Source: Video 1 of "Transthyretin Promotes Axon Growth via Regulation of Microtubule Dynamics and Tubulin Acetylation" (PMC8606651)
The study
The authors ask whether transthyretin (TTR), a plasma and cerebrospinal fluid protein, influences microtubule dynamics in the axons of mouse sensory neurons, using cultured dorsal root ganglion (DRG) neurons and sciatic nerves.

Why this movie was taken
It is one of two movies cited for the growth cone experiment, which compares untreated neurons with neurons given soluble recombinant wild-type TTR (300 µg/mL, 12 h). By file order this is probably the untreated control, but no caption or label confirms it. Dissociated DRG neurons from 4- to 8-week-old wild-type mice were transfected with a truncated EB3-GFP, which accumulates at microtubule tips; growing tips appear as short spots called comets. Single panel, spinning disk confocal, shown in inverted grey, so EB3-GFP signal is dark. The methods give 60 frames over 2 min (about 2 s per frame), at 37°C. No clock or scale bar is visible.

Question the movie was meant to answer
How many EB3 comets are present in the growth cone, and how fast, how far and for how long do they move?

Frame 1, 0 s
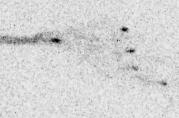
A sensory neuron's axon ends here in a growth cone, the motile tip that steers and extends the axon. Microtubules run bundled along the shaft, then splay apart in the growth cone, where single plus ends probe the actin-rich periphery. EB proteins recognise the GTP-like tubulin cap of a growing plus end, so each EB3-GFP comet reports a microtubule that is polymerising; when growth stops, the cap is lost and the comet fades. In axons, most microtubules are known to point plus-end outward. The experiment asks whether TTR alters how many ends grow and how fast, how far and for how long; this cell is probably the untreated control.

At this moment several microtubules appear to be growing. One strong comet sits where the axon shaft, filled with diffuse EB3-GFP, opens into the faintly labelled growth cone. Four more, one of them weak, are spread in a fan across the distal region, as expected if the bundle has splayed. The most distal comet trails a faint line back toward the axon, probably EB3 weakly bound along the older lattice, which suggests outward growth. A single frame cannot give direction or speed, and non-growing microtubules are largely invisible with this marker.

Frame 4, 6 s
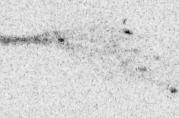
The microtubule ends are polymerising outward, which settles the direction left open at 0 s: all five comets have advanced away from the axon, as expected for plus-end-out microtubules. In cultured mouse DRG growth cones, about 85% of EB3 comets likewise move toward the leading edge (PMC6056669). Growth is uneven. The most distal end went two to three times as far as the comet at the axon neck or the slow one on one flank of the fan, and it continued the line of its faint trail, supporting the idea that the trail marks its own lattice. Differences in tubulin addition could explain this, or retrograde actin flow, known in growth cones, could be carrying some microtubules back as their tips extend.

The comet beside the slow flank one was compact and strong at 2 s, then weakened to a faint streak. Its tip nevertheless kept advancing at much the same slow pace, so weaker EB3 signal does not mean that growth has stopped: its cap may be shrinking, or the tip may be drifting out of focus. Meanwhile a short, steeply angled comet appeared at the flank over the last two frames, suggesting that another microtubule has begun growing or entered focus there.

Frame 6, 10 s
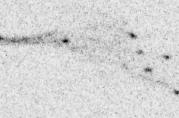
Six microtubule ends are now growing outward, and their rates differ from one 2 s step to the next. The most distal end, fastest before, stayed in place from 6 to 8 s and then advanced to the field edge, with its comet still compact. A retained cap suggests a brief slowdown, or growth matched by retrograde actin flow, rather than catastrophe. The neck comet advanced evenly.

One outer comet is new. A faint spot appeared at 6 s, and at 8 s a strong comet lay ahead of it, about twice as far on as the quickest neighbouring end moved in that time. Two different tips, or one coming into focus further along, are therefore more likely than a single burst of growth; the comet then advanced at an ordinary pace.

The end that had weakened to a streak regained a compact comet further out without breaking pace, so its loss of signal was a fluctuating cap or a focus shift. By contrast, the short, steep flank comet faded by 8 s and has not returned, so its growth episode was brief or its tip left focus. The distal tip's growth may soon pass out of view, which would cut short its measured distance and lifetime.

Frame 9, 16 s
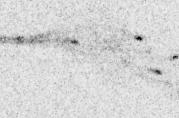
Five microtubule ends keep growing outward, and rates across the fan are now more alike than before, though the flank comet is slowest. The most distal end went out of sight at the field edge by 14 s. The faint line leading to it is still there at 16 s, so that stretch of lattice, if the line is indeed that microtubule, has not depolymerised. The tip probably left the field, but a catastrophe just at the edge cannot be excluded.

The comet between the flank and the outer ends weakens steadily to a trace while still moving outward. Its microtubule is probably losing its cap before pausing, although a tip tilting out of focus would look the same. One outer comet instead lengthens, turns its course and travels slightly further than the others. In vitro, faster growth makes longer EB caps, but two overlapping ends could also explain it. The neck comet advances from the axon toward the splayed region, probably supplying the cone with a new microtubule.

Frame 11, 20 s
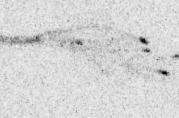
Microtubule growth in the fan continues, and the end I thought was losing its cap is polymerising again. Its comet had fallen to a trace at 16 s, too faint to place reliably, then returned at 18 s hardly further out than at 14 s, and by 20 s was stronger and advancing. That fits a brief pause followed by renewed growth; a small setback cannot be excluded, and a neighbouring end starting nearby would look the same.

The flank microtubule's comet has lengthened and stays strong, and its path bends inward. By 20 s a faint arc runs from the axon along that side of the cone to this comet, probably its older lattice, which would make it a long microtubule curving along the cone's side. The long outer comet still advances fastest, whereas the neck comet moves more slowly than before.

One outer end is being cut off by the field edge, so its track will be truncated. The faint line left by the earlier distal microtubule is no longer clear, through depolymerisation, EB3 unbinding or focus.

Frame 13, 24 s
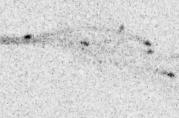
A new microtubule end is now growing at the distal axon shaft. Its comet was absent at 20 s, appeared at 22 s and moved slightly toward the cone by 24 s. Growing ends here cover too little ground in 2 s to have come from the field edge, so it probably arose on site, by rescue of a shortened microtubule or by nucleation, unless it came into focus. The neck comet now advances about as fast as the outer one, although its EB3 signal has not risen, so its slower spell was temporary and its brightness says little about its rate.

The flank end makes a quick step to 22 s and then slows, while its neighbour keeps a slow, fairly even pace; both keep their comets. The outer comet stretches, then resolves into a strong front with a weaker trail, which could be a long EB-binding zone or a second end behind.

The edge comet has left the field, leaving a faint line. A diffuse, steep signal appears at the flank at 24 s, perhaps renewed growth like the earlier brief episode there, but one frame gives no direction.

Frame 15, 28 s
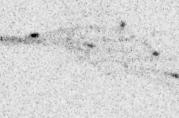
The flank microtubule has lost its EB3 comet, but whether it has stopped growing is unclear. The comet was strong at 24 s, faint and hardly further out at 26 s, and gone by 28 s, which fits cap loss after the slowing seen earlier. A faint streak remains at and just beyond its last position, so rapid shrinkage is not evident; a pause, slow growth with little EB3, or focal loss are all possible. Its neighbour keeps polymerising outward, and its comet is compact and strong again. The two tips could have merged, but the flank tip would have needed a jump well beyond the rates seen here.

The steep flank signal is now supported as a growing end: it strengthens, becomes compact and advances sideways toward the cone's margin at roughly half the pace of the shaft comet. It probably follows a microtubule curving off the main axis, perhaps against actin flow.

The new shaft end sustains its growth toward the cone, arguing against a brief focus artefact. The neck end advances with a thinner comet, and the outer end reaches the field edge, so its track will be truncated.

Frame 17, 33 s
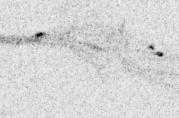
The flank microtubule carries a comet again, and its tip moved on while it was dim. EB3 builds up at the leading end of its faint streak by 31 s and forms a strong, compact comet by 33 s; between 26 and 31 s the tip gained about two ordinary steps. It therefore probably kept growing with little EB3 signal or out of focus, rather than pausing, although a second end on the same path could look alike. From 31 to 33 s the signal doubles with almost no advance. Its neighbour grows just ahead, slowing after 31 s but keeping a strong comet, so signal strength and speed are not tightly coupled here.

The steep end loses EB3 without advancing and by 33 s leaves only a faint line along its sideways course. It has probably stalled near the cone's margin, perhaps against actin, unless it left focus. The neck comet fades into a streak while its front still moves outward, suggesting a weakening cap or focus loss. The shaft end keeps growing toward the cone, more slowly after 31 s, while the outer comet has left the field.

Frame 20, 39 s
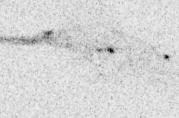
Another microtubule end now carries a strong comet in the central cone, well ahead of the end that came from the axon neck. The neck end is a faint spot at 35 s and a streak by 37 s, and at 39 s it is the weaker, rear spot, still at about its 37 s position. The strong front comet lies much further on than any end here grows in 2 s, so it is probably a separate tip. Signal was already faint at the streak's leading end at 37 s, which fits a cap assembling on a rescued or paused end, or a tip rising into focus.

The flank microtubule's comet weakens by 35 s without advancing, is a trace at 37 s and is gone by 39 s. This suggests a stall or a catastrophe, unless it left focus. Its neighbour keeps growing outward, its comet dimming at 37 s and recovering.

The shaft end also advances to where the cone opens, with a weaker, more diffuse comet. The steep end's line has almost disappeared, with no sign of regrowth.

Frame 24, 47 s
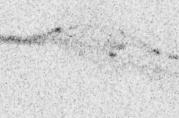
Two microtubule ends are growing in the central cone. The rear spot advances steadily outward and its path separates from the front comet's, which confirms that it is a tip of its own, the one that came from the axon neck, rather than trailing EB3 on the same lattice. The front end barely moves until 43 s, jumps forward by 45 s, then fades to a diffuse streak, suggesting a weakening cap or focal loss, while the rear comet stays compact.

Near where the flank comet vanished, EB3 reappears faintly at 43 s, is strong by 45 s and moves slightly outward as a double spot by 47 s. It starts only a little beyond where the comet was lost, far less than normal growth would have covered in that time. A faint arc along that side of the cone points toward it, so the flank microtubule has probably resumed growth after a real pause or limited shortening, though a second end on that path is possible.

Its neighbour grows to the field edge, its comet elongating and weakening. The shaft end, its comet compact again, enters the cone along the same side as the arc, perhaps guided by existing microtubules.

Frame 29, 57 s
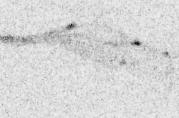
The front end in the central cone has regained a strong comet and is now the most strongly labelled growing microtubule, so the weakening I inferred at 47 s did not lead to arrest. EB3 gathers into a spot just ahead of the diffuse streak by 49 s, then strengthens to a peak around 55 s. The tip advances outward at every step at a nearly even, rather fast pace, so EB3 roughly doubles without growth speeding up; a change in focus or in EB3 binding is as likely a cause as faster tubulin addition.

Its rear partner does the reverse in signal: its comet stretches at 49 s, becomes diffuse and weak, and only partly recovers by 57 s. It nonetheless grows as fast as the shaft end throughout. Opposite brightness changes in ends so close together argue against a cone-wide change, and again show that a dim comet can belong to a microtubule growing normally.

The flank end's resumed growth lasts, in uneven and mostly short steps, and its comet dims by 55 s. The shaft end grows steadily along the cone's side, following the arc. The flank end's neighbour leaves the field, truncating its track.

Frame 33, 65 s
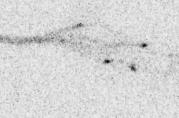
Another microtubule end has probably begun growing in the central cone, behind the rear partner. Its comet appears by 63 s, where none was visible at 61 s, and strengthens by 65 s with almost no advance. That fits a cap assembling on a rescued or paused end before it extends, although nucleation or a tip coming into focus would look similar. A single step gives no reliable direction.

The rear partner has recovered: it advances at every step, and its comet sharpens. The front end instead nearly loses its comet at 61 s, leaving a diffuse streak, then regains a compact one by 63 s and advances fastest in the last step. This second fade and recovery suggests a brief pause with a fluctuating cap, unless focus shifted.

The flank end creeps outward, then fades to a trace by 65 s short of the field edge, probably stalling again. The shaft end still grows slowly along the cone's side, but its comet weakens while a faint line behind it, probably lattice, reaches back to the axon.

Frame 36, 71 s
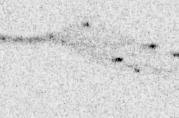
The end that appeared in the central cone at 63 s is now clearly a growing microtubule: its comet advances outward throughout, at first modestly and then about twice as fast from 67 s. A strong EB3 signal before much extension fits a cap that formed on a paused or rescued end, although this does not rule out nucleation or a tip coming into focus.

The flank end had only paused, so my 65 s reading of a stall was at most a brief one. Its trace strengthens from 67 s, and the tip reaches the field edge by 69 to 71 s, where its track will be cut off.

The two older central ends diverge again. The more distal one dims and barely moves at 67 s, then rebuilds its comet and speeds up. The other, just ahead of the new end, creeps outward, keeps a strong comet until 69 s and weakens by 71 s, perhaps approaching a pause. The shaft end grows at its usual pace, but the faint line behind it has largely disappeared, probably through EB3 unbinding or a focus shift, since its tip persists.

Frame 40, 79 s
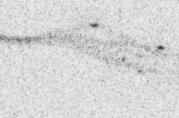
Several growing ends falter together around 75 s. The shaft end dims, and the distal and rear central ends nearly lose their comets, yet all three recover compact comets by 77 s. Such synchrony is hard to explain by independent cap losses. A focus shift would fit, but it cannot have been uniform: another end, between the central paths, emerges at 73 s and is at its strongest at 75 s, just when its neighbours dim, and the axon shaft keeps its diffuse signal. A local tilt or height change in the cone is more likely, with a brief slowdown of several ends as an alternative. My earlier reading of every fade as a cap event should be held more loosely.

The microtubule that began growing at 63 s behaves differently. Its tip holds position from 71 to 77 s while EB3 steadily drains away, so it has probably paused. A weaker spot slightly further out at 79 s may mark renewed growth.

The distal end ends up well ahead and strongly labelled, whereas the rear partner barely gains ground. The shaft end pauses briefly, then regains its usual pace along the cone's side. The end between the central paths advances outward as it fades by 79 s: a short growth episode, or a passage through focus. The flank end has left the field.

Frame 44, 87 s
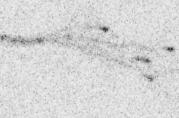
Microtubule growth picks up again across the cone, and two ends I had seen falter resume. The end between the central paths, faint at 79 s and almost lost at 81 s, regains a compact EB3 spot at 83 s and then speeds up as the comet lengthens. Its tip had edged slowly outward meanwhile, so it probably slowed and rebuilt its cap, rather than ending a short growth episode, unless refocusing or a second end explains the return. The end first seen at 63 s also advances from 79 to 85 s, supporting renewed growth. By 87 s a double streak marks the two paths. Its rear part lies much further on than this end could grow in 2 s, so that end may have faded beside one long comet, or a different tip may now carry the signal.

The rear partner regains a strong comet and grows in spurts, its path bending away from the cone's axis as the signal weakens after 83 s. The shaft end speeds up and curves inward, one of the longest runs here, while the distal end nears the field edge. A spot at the axon neck at 87 s may be a new end, but one frame cannot show growth.

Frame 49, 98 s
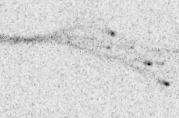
The double streak at 87 s was probably two growing ends: the tip of the path between the two central ones pulls ahead by 94 s, and a separate comet, probably the end first seen at 63 s, advances behind it. This argues against my alternative of one long comet. By 98 s their signals reverse, with the rear comet strong and the front one a faint streak that has barely advanced, perhaps a weakening cap. Their opposite changes are hard to explain by a uniform focus shift.

The rear partner hardly moves until 89 s, then grows fastest here. It dims sharply at 92 s while still advancing, so dimming alone does not mean a pause; by 98 s it is strongly labelled.

The shaft end creeps inward on its curve, fades at 96 s and recovers at 98 s. The distal end passes out at the field edge, truncating its track. The neck spot of 87 s does not persist as a comet, so a new end there is unsupported. Two faint central spots at 98 s need later confirmation.

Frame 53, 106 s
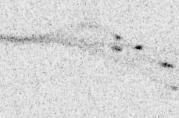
Two more microtubule ends in the central cone are now growing, so the faint spots at 98 s were probably real tips. The one nearer the axon strengthens by 102 s and advances at each later step, becoming more diffuse by 106 s. The one further out moves little until 100 s, is lost at 102 s, reappears further out at 104 s and is strongly labelled by 106 s. Its positions before and after the gap fit growth at an ordinary pace throughout, so it probably kept polymerising while its comet was too weak to see. Because its neighbours kept clear comets at 102 s, a cone-wide focus shift is unlikely; a local tilt, a thin cap or a different tip remain possible.

The end first seen at 63 s grows fastest, accelerating until 104 s and then slowing. The end ahead of it loses its EB3 streak after 98 s, probably because its cap weakened. The double comet at 106 s could mean that end has resumed, or show uneven EB3 on one long cap.

The rear partner slows sharply, then moves on toward the field edge as its comet weakens. The shaft end almost stalls, dims, and regains a compact comet as its inward growth picks up.

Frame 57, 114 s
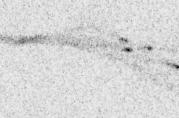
Microtubule growth in the central cone is steady: both ends confirmed at 106 s keep advancing outward and cover almost the same distance. The one nearer the axon moves by nearly equal steps throughout, and its comet strengthens from 112 s without a matching rise in speed. The one ahead keeps growing while its strong comet stretches and weakens, then forms a compact front with a faint trail by 112 s, so lower EB3 signal here did not mean a pause.

The distal double comet is now more likely two ends: the front spot pulls away while the rear one hardly moves to 110 s, and by 112 s they are separate and unequal. By 114 s a strong tip reaches the field edge with a streak behind, probably the front end, because the rear one would have needed an unusually long jump.

The rear partner, the end that left the axon neck at the start, reaches the edge by 108 s and is lost from view by 112 s, truncating the longest track here. The shaft end grows inward, then barely advances after 112 s, perhaps pausing, although its comet persists.

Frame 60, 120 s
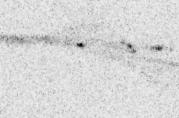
A new microtubule end is probably starting to grow in the proximal cone, on the course the neck end followed early in the movie: EB3 is faint there at 118 s, then forms a strong comet slightly further out by 120 s. Rescue or nucleation would fit, though a tip coming into focus is possible and one step makes direction tentative.

The shaft end had only paused briefly. It hardly moves to 116 s, then advances and bends inward, leaving a weak spot behind that could be residual EB3 or another tip. Its path now converges on the nearer central end, which slows at each step while its comet weakens sharply from 116 to 118 s. The end ahead keeps a strong comet and makes its largest advance from 116 to 118 s.

The distal tip is gone by 116 s, leaving a fading line; it probably left the field, but cap loss at the edge would look similar. Growth thus continues as recording ends, truncating several tracks.

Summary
In this sensory growth cone, microtubules leave the axon bundle and splay into a fan, where plus ends explore the periphery. EB3-GFP marks only ends with a growing cap. At 0 s five ends carried comets, and by 6 s all were advancing outward, as expected for plus-end-out microtubules. No sustained growth toward the cell body was seen; in other mouse DRG growth cones about 85% of comets also move outward (PMC6056669).

Single 2 s steps varied, but most ends grew at a nearly constant rate over tens of seconds. The neck end grew from 0 s until it left the field at about 110 s, and the shaft end from 22 to 120 s, along the cone's side and then inward. The clearest pause was in the flank end, which barely advanced from 33 to 45 s and then regrew. A short sideways episode at the margin ended by 33 s. Distal ends repeatedly left the field (by 14, 24, 33, 53, 77, 98 and 112 s, and probably 116 s), while others appeared behind them: in the distal shaft at 22 s, in the central cone at about 39, 63, 73 and 98 s, and probably in the proximal cone at 118–120 s. The cone thus kept replacing its growing ends, without collapse; its leading edge is not in view.

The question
Partly answered. About four to six comets are present at most times (occasionally two or three are clear), from about fifteen tracks, depending on whether recovered comets are counted as new. Without a scale bar, speed and distance are only relative. Averaged over their tracks, ends differ less than twofold (flank end slowest), although from 0 to 6 s the fastest tip outpaced the slowest two- to threefold. The neck end travelled about 70% of the field width and the shaft end about 60%. Lifetimes run from a few seconds (steep flank signals, 4–6 s and 24–31 s) to over 100 s, pauses included. Field exits, possible local focus changes (75 s) and crossings bias these values. One cone, of probable but unconfirmed control status, cannot show a TTR effect.

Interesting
1. Ends lose their EB3 and regain it further along their path, often having grown at an ordinary pace meanwhile (flank, 26–31 s; central end, 100–104 s), and comets brighten without speeding up (front central end, 49–55 s). Counting each fade as the end of growth would overstate comet number and shorten lifetimes. In vitro, faster ends carry more EB (PMC4829430), so local focus changes may contribute here. Moderately sure; replacement tips could mimic it. Test: image EB3 with a tubulin label in a thin z-stack.

2. The shaft end enters the cone along the arc leading to the flank end (47–57 s), and its path later turns inward. Existing microtubules or actin may guide newcomers. Low to moderate confidence from a single example. Test: co-image lattice and actin, then sever the arc with a laser or perturb actin.

3. New comets appear in the distal shaft (22 s) and within the cone (39, 63, 73, 98 and 118–120 s), not only at the bundle's visible start. These could be rescue or nucleation sites. Low confidence, as focus entry is possible. Test: map onset sites across many cones with lattice labelling, and disturb CLASP or γ-tubulin.

